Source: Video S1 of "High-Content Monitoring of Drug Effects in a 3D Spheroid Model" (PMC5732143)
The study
The authors set up a low-cost way to culture human prostate cancer cell lines in 96-well plates, image them over days and measure their responses to anticancer drugs, all in the same plate.

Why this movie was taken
It is part of the basic description of the culture method, before any drug is used. VCaP cells, a human prostate cancer line, were dispensed as a single-cell suspension in growth medium into a U-bottom well of untreated polystyrene, a surface that inhibits cell attachment. Single panel, grey transmitted light, with no fluorescent marker or dye mentioned. Such recordings were started immediately after adding the cells, on a video microscope with a culture chamber (Zeiss Axiovert 200 M) or a lens-free microscope in the incubator; which one was used here is not stated. 121 frames; frame interval, total duration, number of cells seeded and scale are not given, and no clock or scale bar is visible in the frames shown.

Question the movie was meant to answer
How do the cells behave over time, individually and as a group, after being placed in this type of well?

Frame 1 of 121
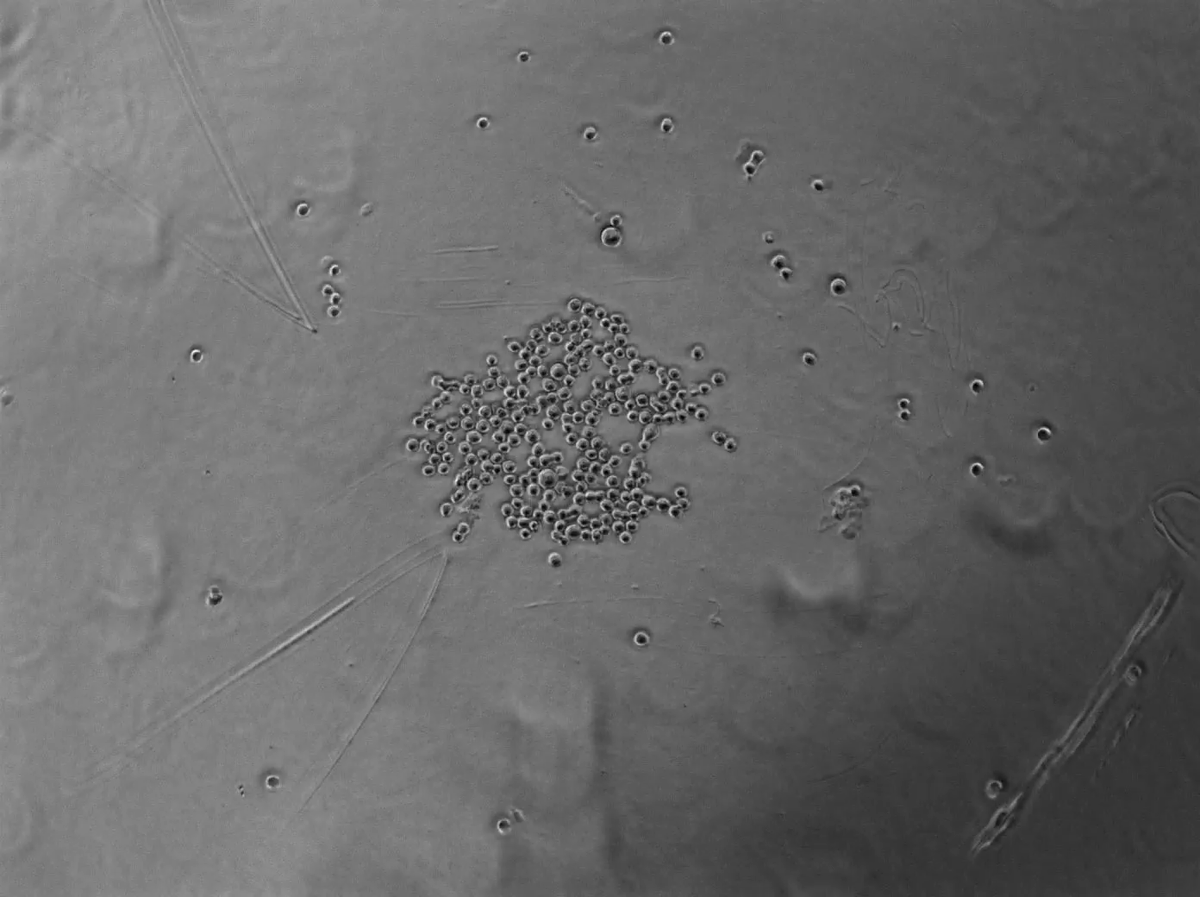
VCaP cells come from a vertebral metastasis of prostate cancer and, as known from other work, keep epithelial features, including E-cadherin, the calcium-dependent adhesion molecule that joins neighbours through their actin cortex. On ordinary culture plastic, integrins grip adsorbed matrix proteins and let such cells spread. Here the untreated polystyrene offers little grip, so cortical tension should keep each cell round, and cell–cell contacts become the main adhesion available. The curved floor adds gravity, which brings settling cells together at its lowest point. The movie asks what the cells do next: stay separate, crawl, divide, die or bind into a common tissue.

At this moment the population is gathered but not yet a tissue. Roughly two hundred cells lie in a loose, mostly single-layered patch, with open gaps and short chains, and each keeps its own round outline. None shows an obvious flattened edge, consistent with poor attachment. A few dozen cells remain outside as singles, pairs or small groups. Sedimentation probably made this patch, since recording began just after seeding; one frame cannot tell resting contact from true adhesion. Pairs could be early contacts, incompletely separated cells or recent divisions. The few larger cells may be polyploid or preparing to divide. The long streaks are probably scratches or fibres, not cell processes.

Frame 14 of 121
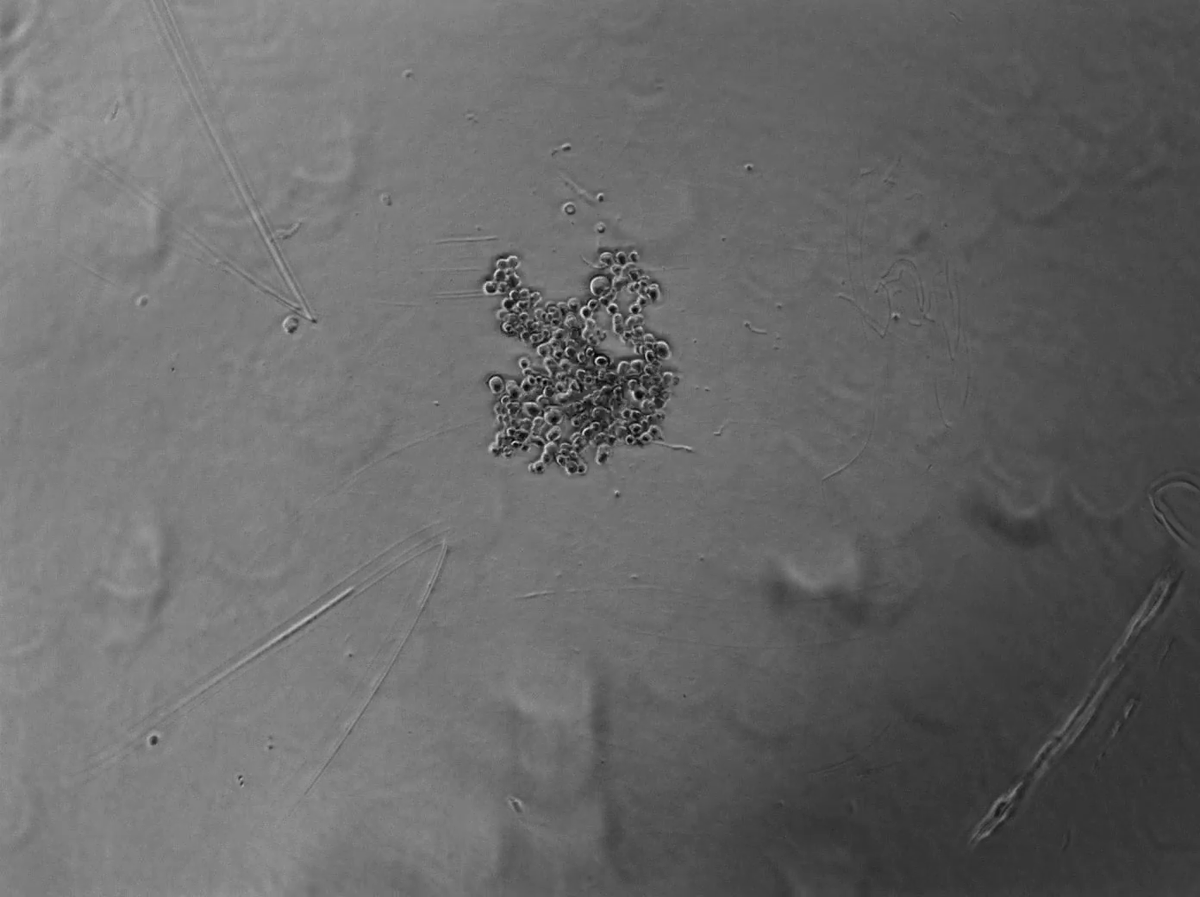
The VCaP cells are turning from a settled pile into a cohesive, contracting network. First, nearly all the outlying cells vanish from the slope by frame 3 while the patch gains cells, including the large one that now sits in its upper arm. This fast arrival of round cells with no visible protrusions suggests rolling or drifting down the curved floor rather than crawling.

The patch then loses about a third of its footprint, and its middle darkens as cells crowd and overlap in more than one layer. Shrinkage is uneven: a gap already present in the lower sheet widens until about frame 10 and closes by about frame 12, while a bay cuts in from the edge and leaves two arms. Cells along these gaps stay linked in strands and move as groups, so many contacts now seem to bear load, which gravity alone would not explain. Probably E-cadherin junctions are forming and actomyosin is pulling through them, tearing weak links while shortening strong ones; in breast cell lines, blocking E-cadherin prevents spheroid formation and disrupting actin leaves only loose clusters (PMC6361217). Individual outlines remain visible, so compaction is still early.

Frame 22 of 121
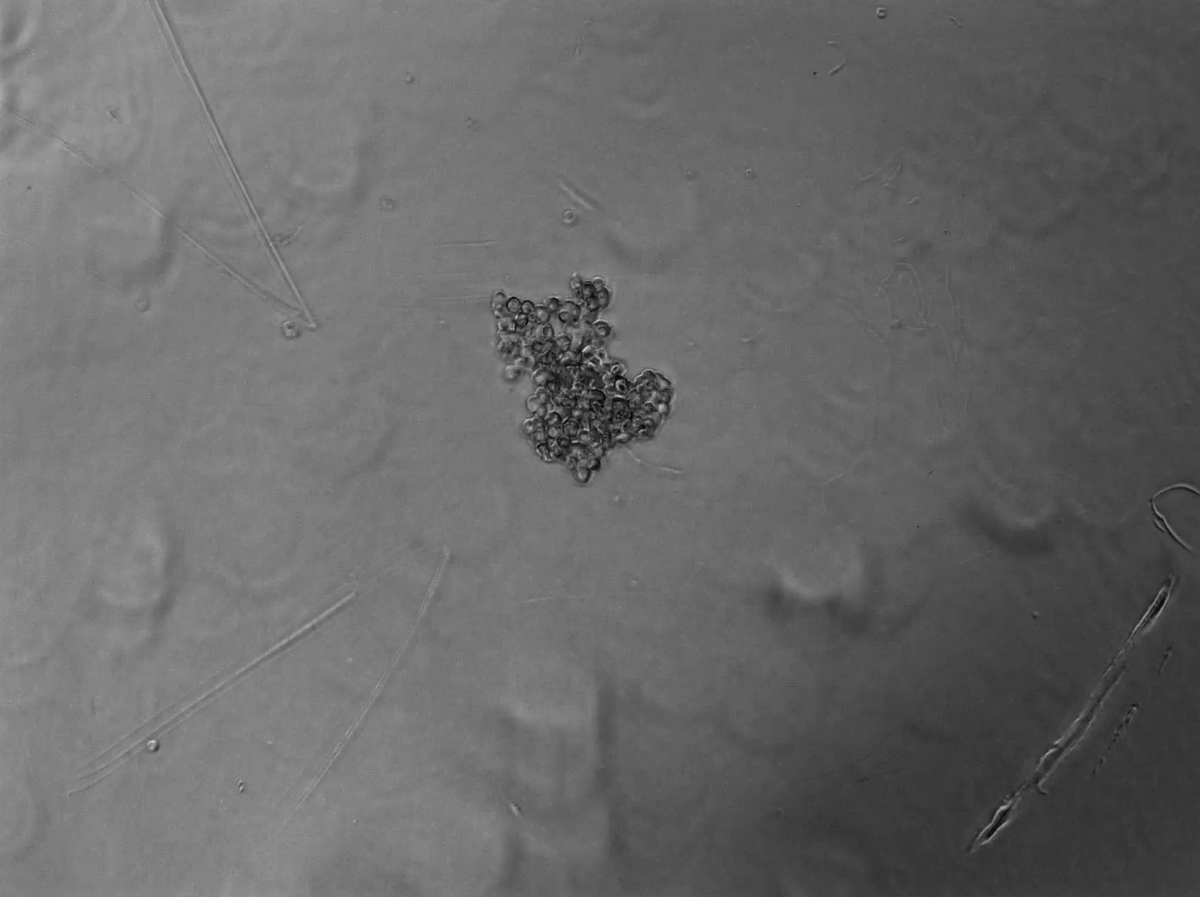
The VCaP cells are pulling their open network into one thicker aggregate. The two arms beside the bay swing together and meet by about frame 17, and the large cell moves sideways with its neighbours by several cell widths. This coordinated movement strengthens the case for load-bearing contacts. The bay was therefore not a lasting tear: cells probably formed new junctions where the arms met, while actomyosin tension shortened the strands between them.

The inner gap also closes, and the footprint shrinks by roughly a quarter to a third. Compaction remains uneven: the lower part is dense and multilayered, with a smoother, rounded side lobe, while the upper part stays looser and notched. Cells there probably have fewer neighbours to pull against. Part of the smoother look after frame 17 reflects a focus shift, but the shrinkage does not. Cells probably stack as the area falls, since no large-scale loss is visible. A few outlying bodies barely move, giving no sign of crawling toward the aggregate.

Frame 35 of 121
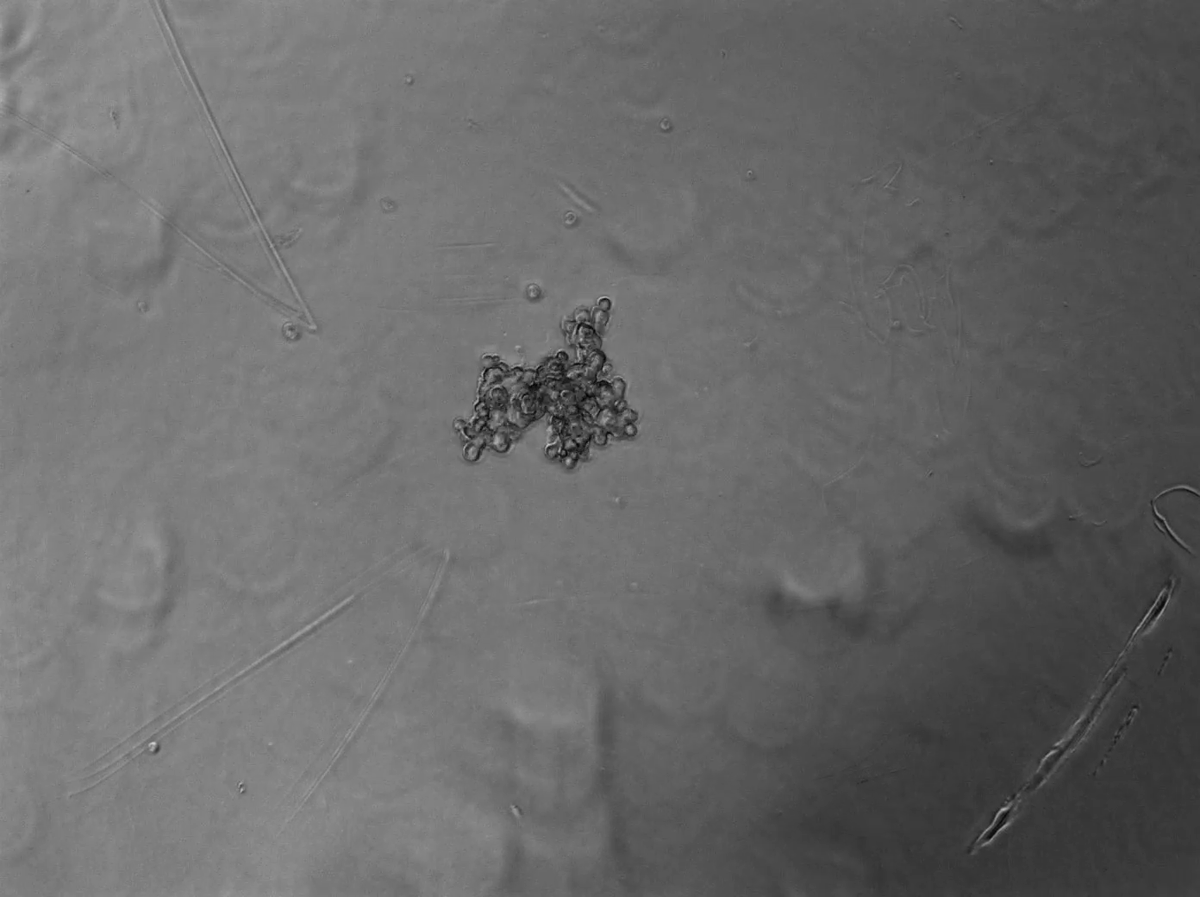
The VCaP aggregate is remodelling, not steadily rounding up: its cells stay joined while lobes fold and swing around a crowded centre. The lower mass, which had looked dense, opens into a C-shaped bay by frame 26. The former upper lobe then sweeps to one side and downward while the side lobe, held by a thin strand of cells, swings to the top, giving a largely coherent turn of the whole aggregate. The bay narrows to a notch as the lobes approach.

Actomyosin probably pulls unevenly through cadherin junctions, breaking some and making others; with so little grip on the floor, unbalanced forces can turn the whole aggregate. Gravity or gentle flow could contribute, although the outlying bodies mostly stay put.

A round cell at the tip of the retreating lobe stays behind at frame 29, probably shed because its floor contact outlasted its neighbour bonds. The footprint still falls by about a fifth, so contraction continues through the folding, and rounded rim cells show that compaction is incomplete.

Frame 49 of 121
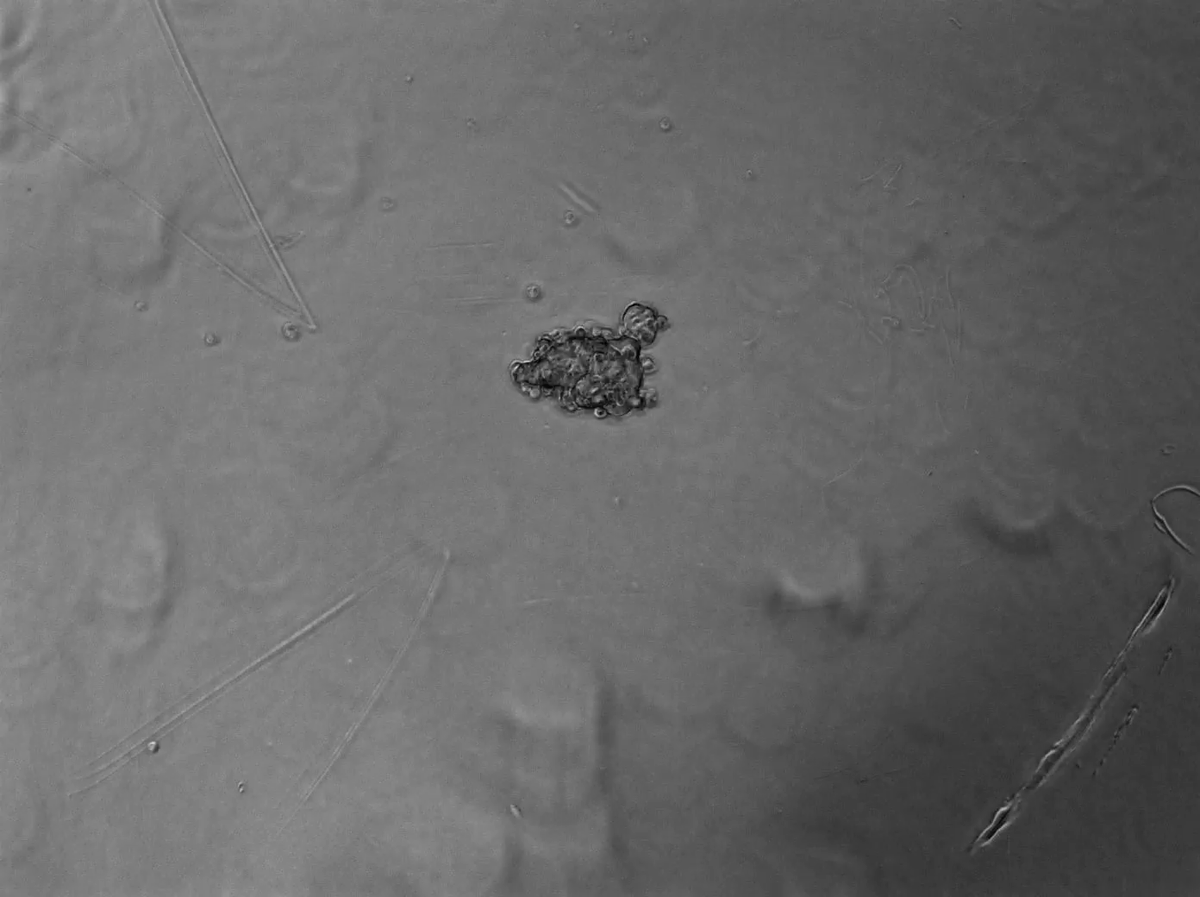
The VCaP aggregate is now behaving like one cohesive tissue: its lobes merge into an oval body instead of folding around gaps. The left arm shortens and draws inward, and the notch between the two lower lobes closes between about frames 42 and 47. The footprint falls by roughly a quarter to a third, most likely through stacking and tighter packing, since no large-scale cell loss is visible.

The upper side lobe rounds up first on its own. Its chain of cells gathers into a smooth-edged knob on a narrow neck by frame 40, and the neck then shortens until the knob sits against the main body. Small groups thus compact before the whole does, as expected if cadherin adhesion and cortical actomyosin together give the tissue an effective surface tension. Much of the rim is smoother, probably because neighbours flatten against one another, although round cells still protrude in places. The shed cell stays where it was left, so capture still seems to require contact.

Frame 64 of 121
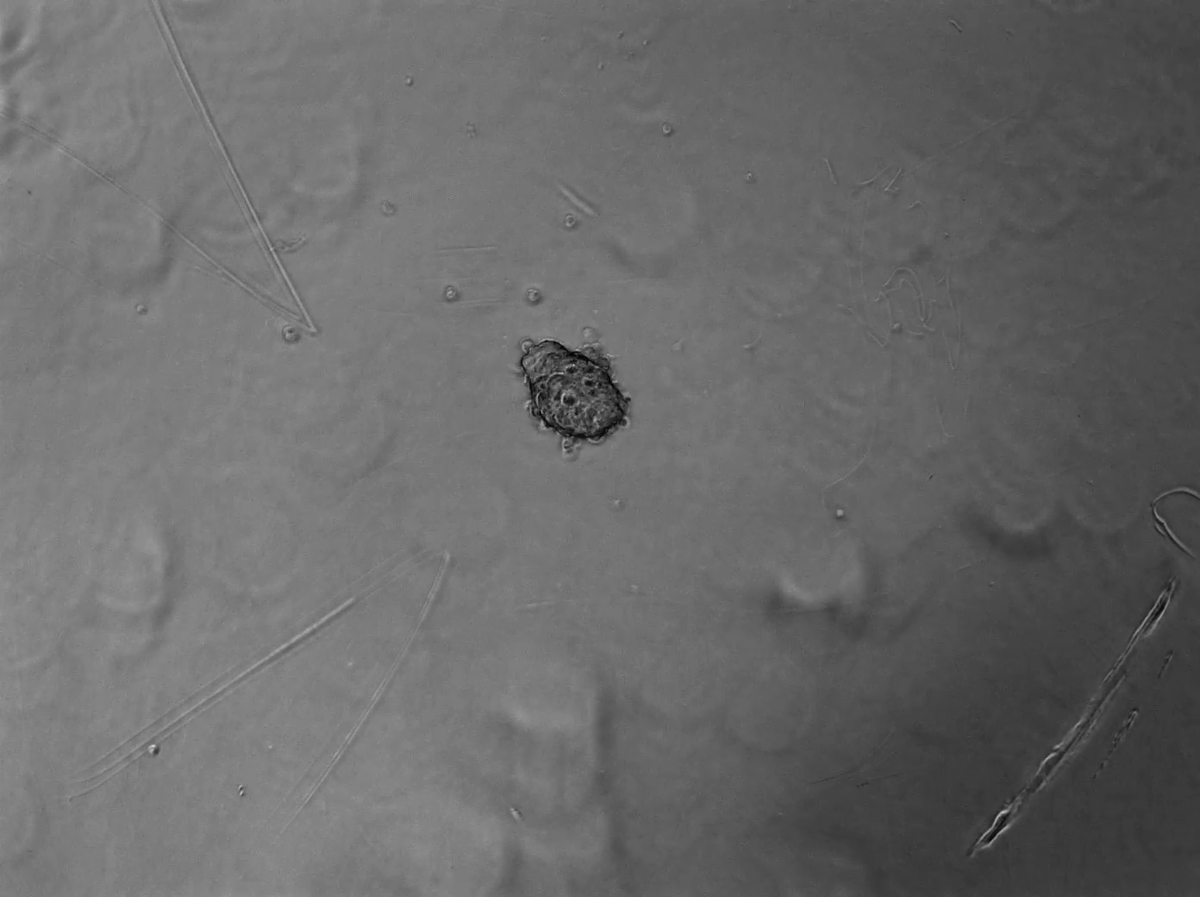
The VCaP aggregate is maturing into a compact spheroid as its side lobes are drawn into the body. The upper knob does not simply round up: it spreads along the main mass by frame 54, is pulled into a tapered point between about frames 57 and 59, then shortens and is absorbed by frame 64. The opposite arm shortens to a blunt end but still projects, with a round cell at its tip. Cell–cell adhesion with cortical tension probably drives both, much as fluid drops merge. Between frames 63 and 64 the whole aggregate turns clockwise by about 40°, its rim cells and surface pattern moving together, so the tilt of its long axis is rotation rather than reshaping and carries the blunt arm upward.

The footprint falls by roughly a quarter, and most cell outlines blur into a dark mass with a sharp rim, as tighter junctions would produce. Round cells still cling outside, perhaps weakly adhesive or dying. Dark interior spots are ambiguous.

One round outlier travels far toward the aggregate between about frames 49 and 53, then stops near the shed cell, so outliers are not all immobile; its speed suggests drifting or rolling.

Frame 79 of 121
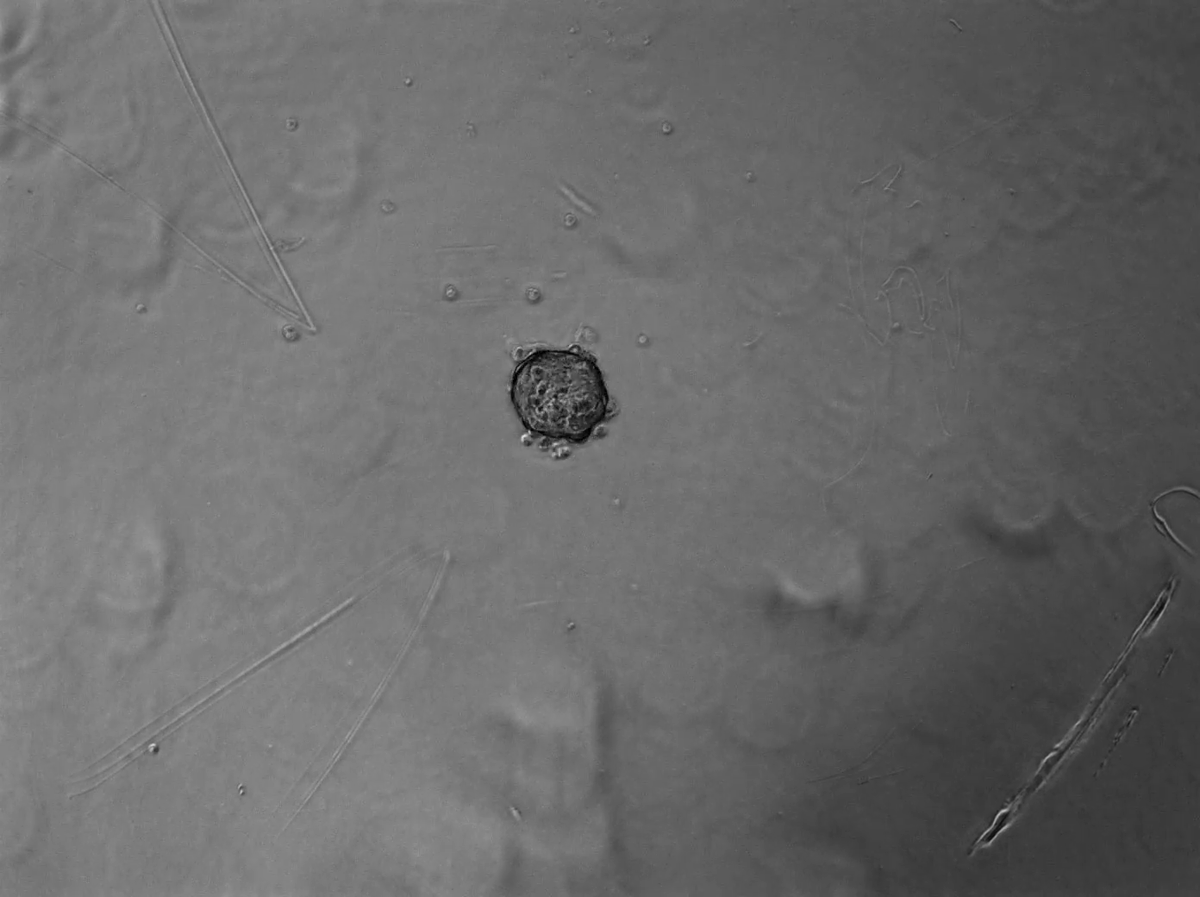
The VCaP aggregate is relaxing from an oval into a nearly round spheroid, now mainly by reshaping rather than shrinking, since its footprint changes little. The knob on its upper end is the former opposite arm, carried there when the aggregate turned; it still projects until about frame 70, then sinks into the body by frame 72. The aggregate also rocks as one piece: it turns upright by frames 69–70 and back by about 45° by frame 73, before the elongation disappears by frame 79. Such rocking fits a tissue with weak floor grip and uneven forces. Cells probably exchange neighbours while cortical actomyosin and cadherin adhesion minimise the exposed surface.

A sharp, almost continuous rim suggests that outer cells flatten into a tensed boundary. Round cells remain outside it, especially in a cluster along the lower edge, so not every contacting cell is incorporated; these may adhere weakly or be dying. The shed cell stays put, while another small body comes to rest near the spheroid without joining it.

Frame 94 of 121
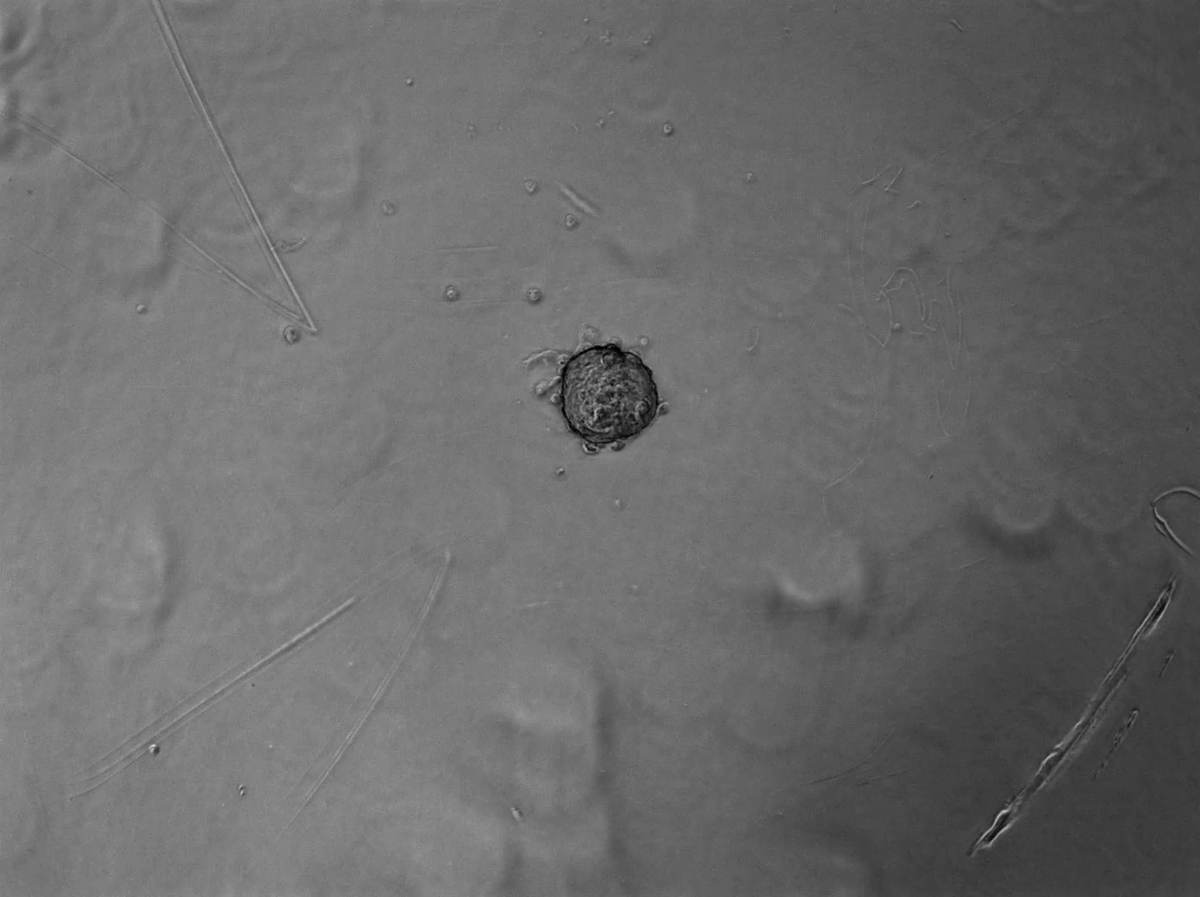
The VCaP aggregate has settled into a stable spheroid that now moves as a single unit. Compaction has run its course: its footprint no longer shrinks but widens by about 8%. Growth by division, uptake of rim cells or slight flattening under its own weight could each explain that, and the frames do not separate them. Focus is an unlikely cause, since fixed bodies nearby stay equally sharp.

The spheroid shifts sideways by about half its diameter, mostly by frame 87, slips back slightly, then advances again by frame 94. Nearby floor-bound bodies stay fixed, so this is real movement over a poorly gripping surface. Rolling, uneven cell traction or gentle flow could drive it.

Loose round cells and strand-like material now sit mainly on its trailing side, while the cluster beneath thins. They were probably dragged, turned or left partly behind, suggesting weaker attachment than within the rim; death is possible but unproven. One outlier jumps close to the spheroid between frames 79 and 80 yet stops short, consistent with rolling, not crawling.

